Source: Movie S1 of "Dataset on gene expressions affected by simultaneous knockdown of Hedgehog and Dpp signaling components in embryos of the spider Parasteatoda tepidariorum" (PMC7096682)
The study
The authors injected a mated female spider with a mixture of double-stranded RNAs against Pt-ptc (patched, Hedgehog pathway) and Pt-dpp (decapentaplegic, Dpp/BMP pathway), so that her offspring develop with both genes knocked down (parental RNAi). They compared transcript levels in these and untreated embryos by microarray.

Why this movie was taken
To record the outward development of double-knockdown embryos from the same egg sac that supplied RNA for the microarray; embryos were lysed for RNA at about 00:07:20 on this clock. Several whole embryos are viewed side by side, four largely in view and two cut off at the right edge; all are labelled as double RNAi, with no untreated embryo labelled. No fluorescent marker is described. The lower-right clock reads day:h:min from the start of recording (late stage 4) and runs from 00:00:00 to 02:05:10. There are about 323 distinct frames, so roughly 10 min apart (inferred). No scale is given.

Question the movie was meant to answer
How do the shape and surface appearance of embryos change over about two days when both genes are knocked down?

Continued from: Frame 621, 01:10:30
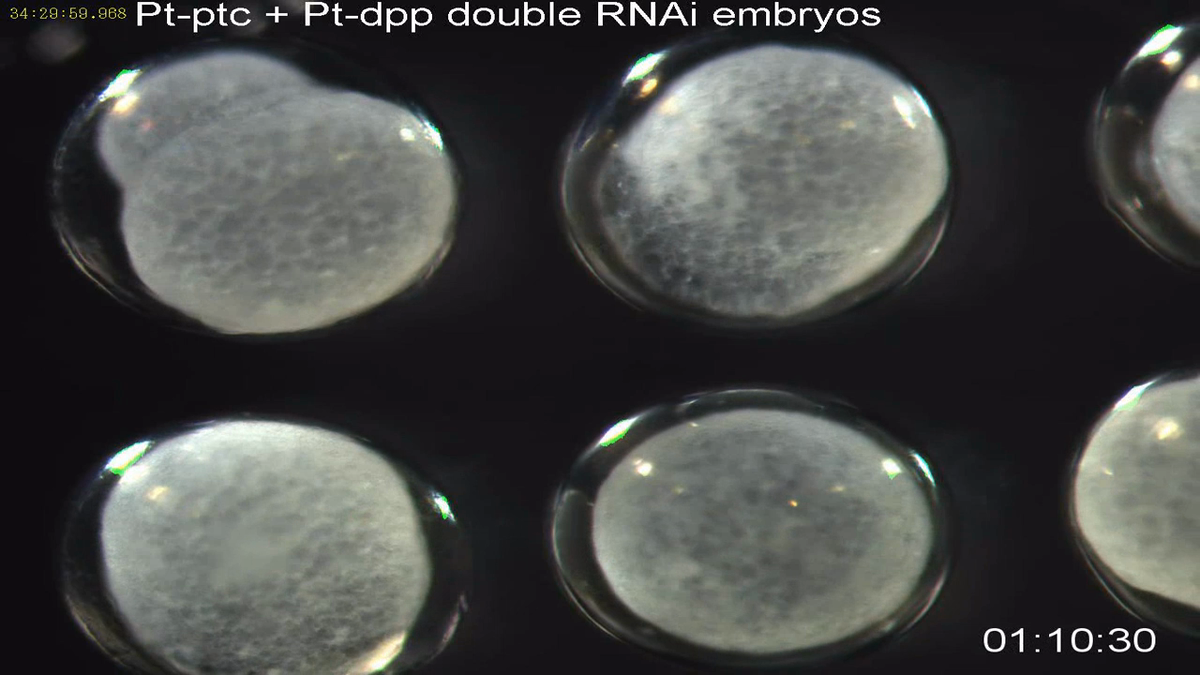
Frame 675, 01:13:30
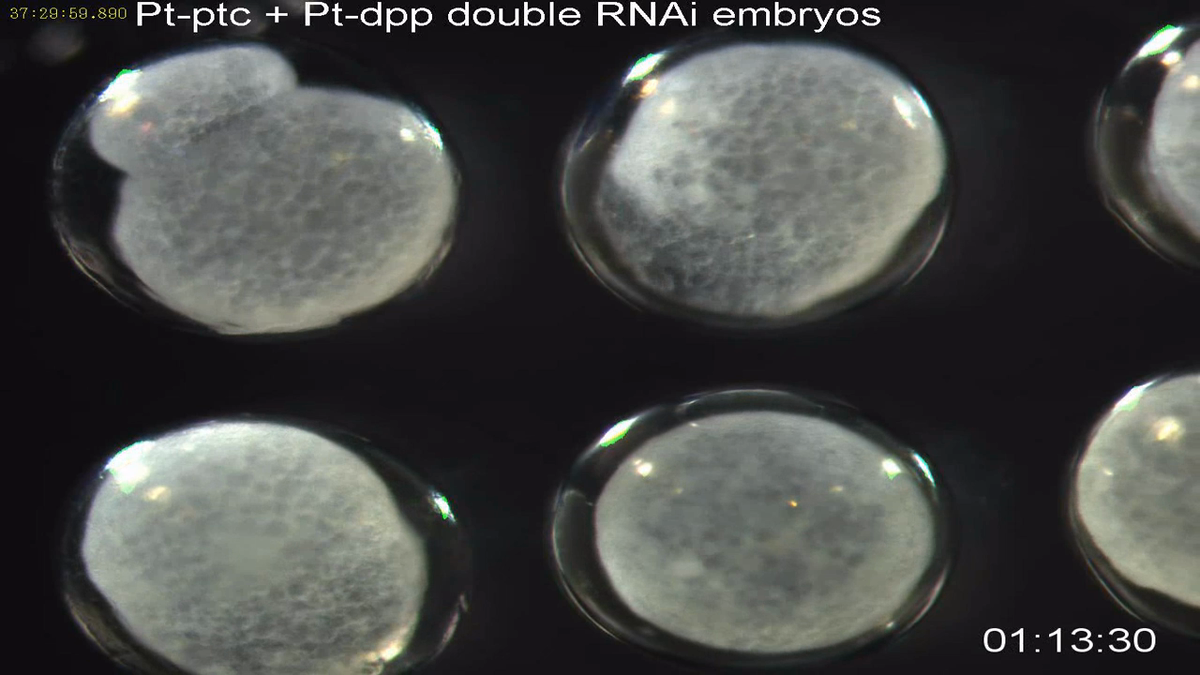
The upper-left embryo continues squeezing its yolk into two compartments. The neck narrows by about a tenth over these three hours, steadily rather than with a snap, and the smaller lobe develops a rounded, overhanging shoulder while the larger body stays pressed against the egg membrane opposite. Such sustained narrowing fits force from a ring of embryonic tissue, probably one that failed to open dorsally without Dpp, although its hidden side could still be incomplete. Yolk globules also sweep across the larger body by about a fifth of its length, so the body is rolling or its yolk is flowing as it narrows.

The lower-left embryo may be starting the same change. From about 01:11:30 one flank dips beside the coarse yolk border, while the opposite flank bulges toward the membrane and the central patch blurs. Local contraction could displace yolk sideways, but no crease crosses the egg, and the whole embryo turns slightly.

The upper-centre embryo also turns, carrying its pale mass around the margin. The mass becomes narrower and coarser yolk texture shows beside it, so cells may gather there or thin out nearby, but part of the change comes from turning. The lower-centre embryo remains unconstricted, and its faint off-centre patch becomes slightly clearer in the same place.

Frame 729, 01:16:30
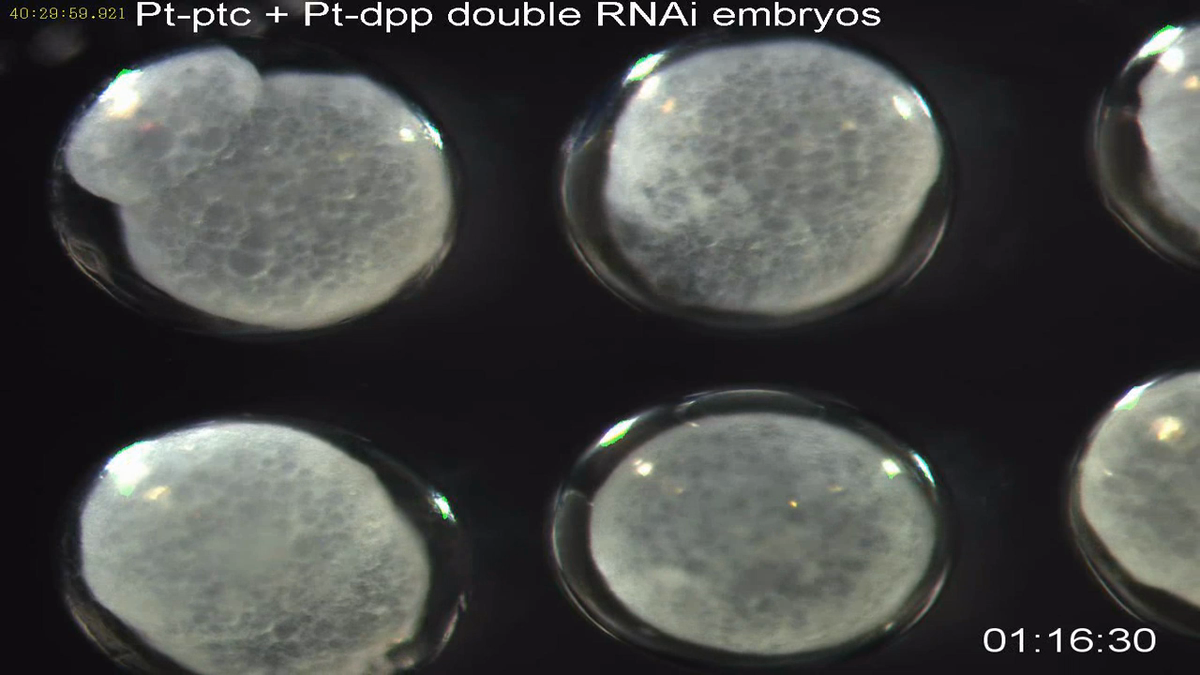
The upper-left embryo is now turning as a whole rather than pinching further. The furrow, the lobe and the yolk globules of the larger body all swing the same way, by nearly twenty degrees, while the neck stays about as wide, so most of the furrow's movement is rotation inside the egg membrane. A ring slipping along the egg is not needed to explain it. Uneven yolk may be shifting the embryo's balance. The dark crease across its middle fades and the smaller lobe swells, so some yolk could also be moving through the neck. Large yolk globules become distinct in both parts, probably because the covering cells thin or the globules merge.

The upper-centre embryo turns in the same direction. Its pale mass becomes a marginal crescent with scattered patches beside it, so its cells are probably dispersing as they are carried around.

The lower-left embryo's flank dip persists without becoming a furrow, and its central patch fades further. In the lower-centre embryo, the off-centre patch broadens and shifts toward the rim, partly together with the surface around it, so little of this need be cell migration.

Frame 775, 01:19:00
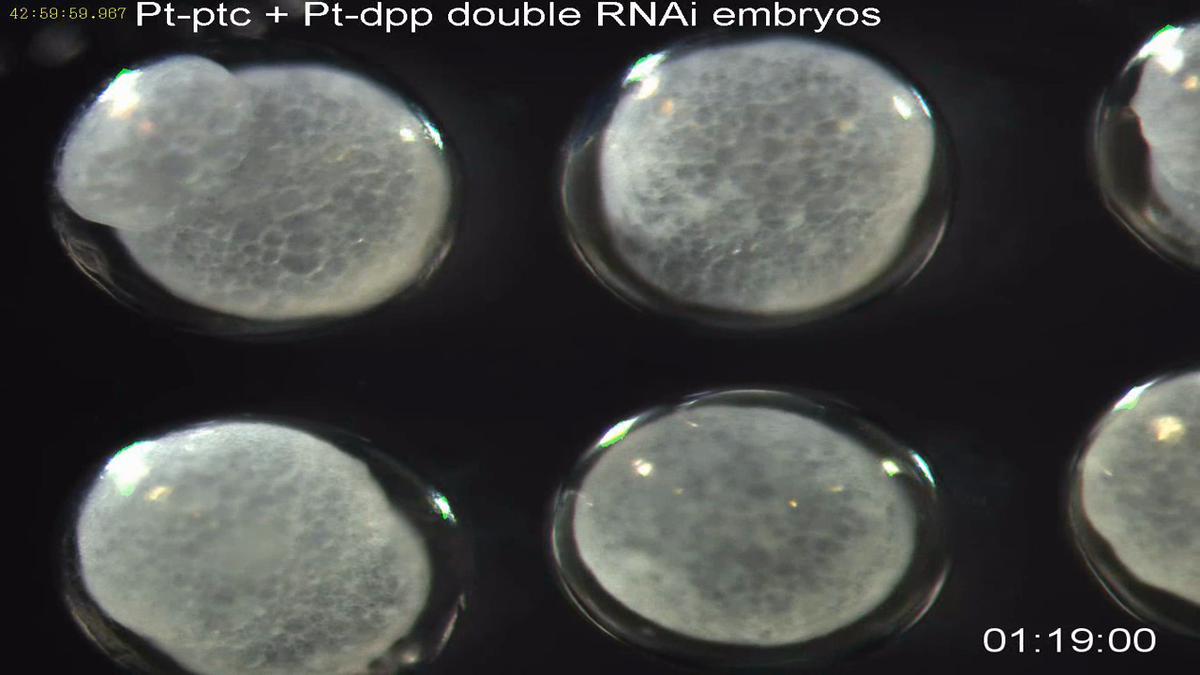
The upper-left embryo keeps turning without pinching off. The smaller lobe and the larger body's yolk globules swing together by about fifteen degrees in the same direction as before, the neck keeps its width, and the lobe now partly overlaps the larger body. Both notches become shallower. The lobe's large globules blur beneath a smooth, pale surface, while the larger body's stay distinct. The lobe is probably rising toward us and out of focus as the embryo turns, or showing more cell-covered surface.

The lower-centre embryo slides sideways within its membrane, widening the fluid space behind it while its outline barely shrinks. Its surface travels farther than its outline, so it is also rolling. Shifting yolk may be changing its balance, but there is no sign of constriction. Its off-centre patch blends into a broad pale margin, carried there by the rolling rather than by its own migration, and the central yolk looks darker by contrast.

In the upper-centre embryo, the marginal crescent and scattered patches persist as the opposite flank draws slightly inward. The lower-left embryo's dip still forms no furrow.

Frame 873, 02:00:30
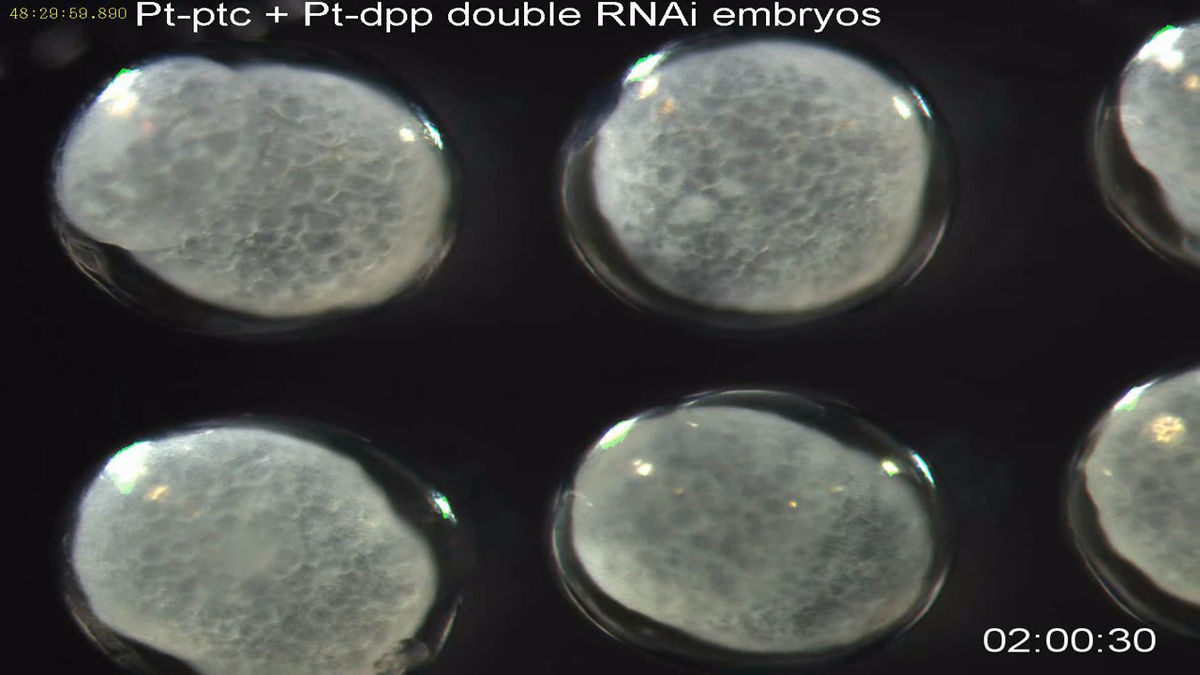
The lower-centre embryo, the last to keep a smooth outline, is now rolling and deforming. Its surface travels across the visible face while its outline shifts much less, and from about 01:21:50 this brings a band of coarse yolk into view at one end. The flanks beside the band flatten and dip away from the membrane, while that end of the body pushes toward its membrane. The lower-left embryo showed a similar dip beside its yolk border, so the siblings may share a response but differ in timing. A contracting sheet edge could indent the flanks this way, or a lopsided body could simply be turning to show a new profile. No furrow crosses it.

The upper-left embryo's smaller lobe settles against the larger body: its overhang flattens, the notches become shallower, the neck widens slightly, and large globules reappear beneath its surface. Turning has nearly stopped by now, so the constriction is probably relaxing, though part of it may have turned out of sight.

The upper-centre embryo keeps turning slowly. Its marginal crescent fades as a few compact pale clumps become distinct over the yolk, perhaps cells aggregating as the sheet breaks up.

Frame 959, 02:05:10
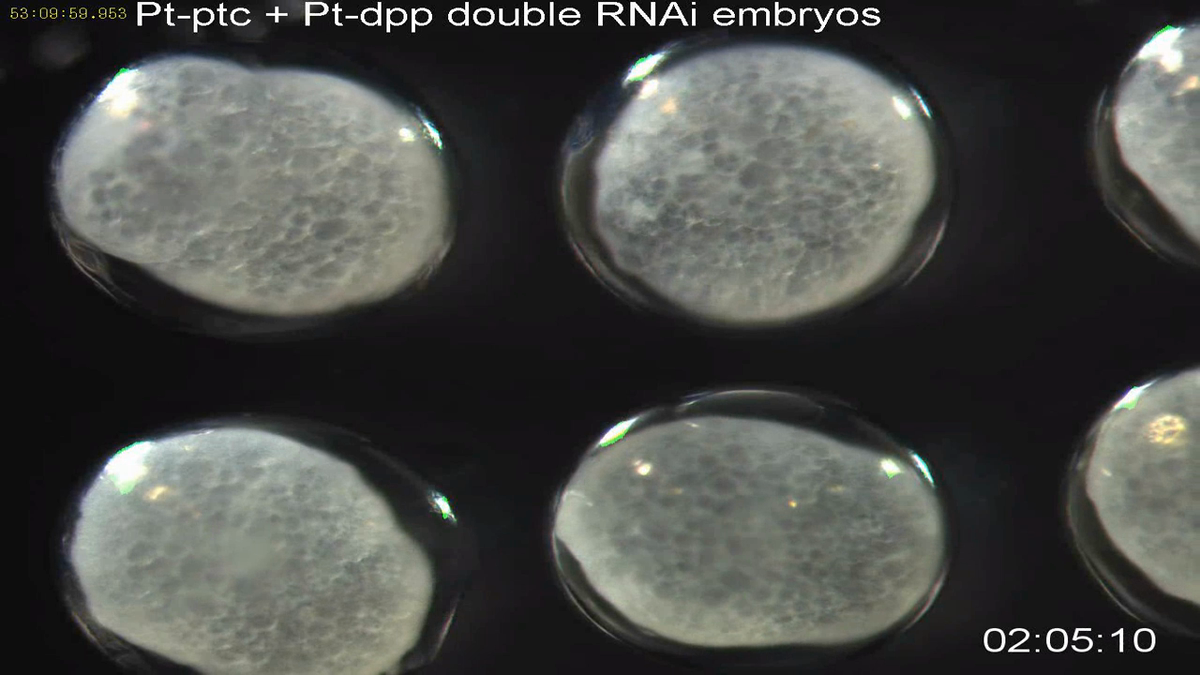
The upper-left embryo no longer holds its yolk in distinct compartments. The remaining notches flatten until lobe and body share almost one outline, the neck widens, and large globules become clear across both. The embryo hardly turns meanwhile, so the constriction has probably relaxed, though its ring could have turned from view earlier.

In the lower-centre embryo, the coarse yolk band fades while the opposite end pushes against the membrane, and a dip forms below that end from about 02:01:10. The body grows longer and flatter, so yolk may be shifting lengthwise, with some further turning. In the upper-centre embryo the whole surface sweeps across the visible face and its pale clumps slide with it toward the nearby flank and fray, so rolling explains their movement better than aggregation. The lower-left embryo changes little.

The recording ends with no recognisable segmented germ band or limb buds on the visible faces. Normal embryos would probably have a segmented germ band by now, so axial organisation appears severely disrupted. Without controls or single knockdowns, this movie cannot separate the two genes' contributions.

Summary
In normal spider embryos, cumulus cells carry Dpp from the germ disc's centre to its rim, where Dpp opens a dorsal field. Hedgehog, restrained by Patched, patterns head to tail and supports cumulus migration. Here both *ptc* and *dpp* were targeted. The discs and primary thickenings still formed (00:00:00), then broke up. In all four embryos some cells left the centre: first at upper centre (from 00:01:50), where they spread along the margin, then at upper left (from 00:05:00), lower left (about 00:07:30) and lower centre (from 00:09:40). The compact groups in the lower embryos stalled partway. No disc opened at its centre, as *ptc* knockdown alone would cause (PMC5574703), and only the upper-centre border frayed.

From about 00:23:40 the upper-left embryo's flank flattened, pale tissue covered its exposed yolk, and a furrow pinched it into two lobes (01:04:10–01:13:30). The whole embryo then turned, and by 02:05:10 the constriction had relaxed or turned from view. A closed, contracting ring of tissue probably drove the pinching, though its far side was hidden. Siblings dented without furrowing. No segmented germ band or limb buds appeared on the visible faces.

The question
The movie answers this partly. The embryos begin as smooth discs with compact thickenings (00:00:00), which have loosened or split by 00:07:50 in most embryos, near the RNA sampling time, before gross deformation. By 01:07:20 the bodies have drawn away from the egg membrane and some flanks are indented; at 01:16:30 one embryo is bilobed. At 02:05:10 large yolk globules show through the visible faces, without recognisable body organisation. The course of shape change is therefore clear, but it varies between siblings. Embryos turn within their membranes, especially after 01:10:30, and this and the hidden sides obscure cell movements. Without untreated or single-knockdown embryos the movie cannot assign changes to either gene or measure knockdown strength.

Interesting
1. The upper-left embryo pinches its yolk, then loses the constriction. A contractile tissue ring could form and later fail or slip. Embryos lacking the dorsal signal elsewhere stay radially symmetric and overgrow the yolk or form a tube (PMC5574703), so the lobe may be a related structure. I am moderately sure of the pinching and unsure of the relaxation. Imaging all sides with membrane and myosin markers, then cutting the ring with a laser, would test this.

2. A compact group leaves the disc centre in siblings at different times, although the cumulus stays central after *ptc* knockdown alone. Incomplete knockdown could explain this, or the groups could be other mesoderm and endoderm cells. The movement is clear, the cells' identity is not. In situ hybridisation for *ptc*, *dpp* and *fascin* (a cumulus marker) in individually filmed embryos would help.

3. Fluid space widens around the embryos, but not for good: the lower-centre body's visible area falls by about 13% by 01:13:30 and nearly recovers by 02:05:10. Bodies may lose and regain volume, or contract and roll so that their profile changes. Yolk globules also become more distinct late, perhaps because covering cells thin or globules merge. I am fairly sure of the appearance, unsure whether it is specific to the knockdown. Volume measurements and labelled nuclei, compared with untreated siblings, would tell.

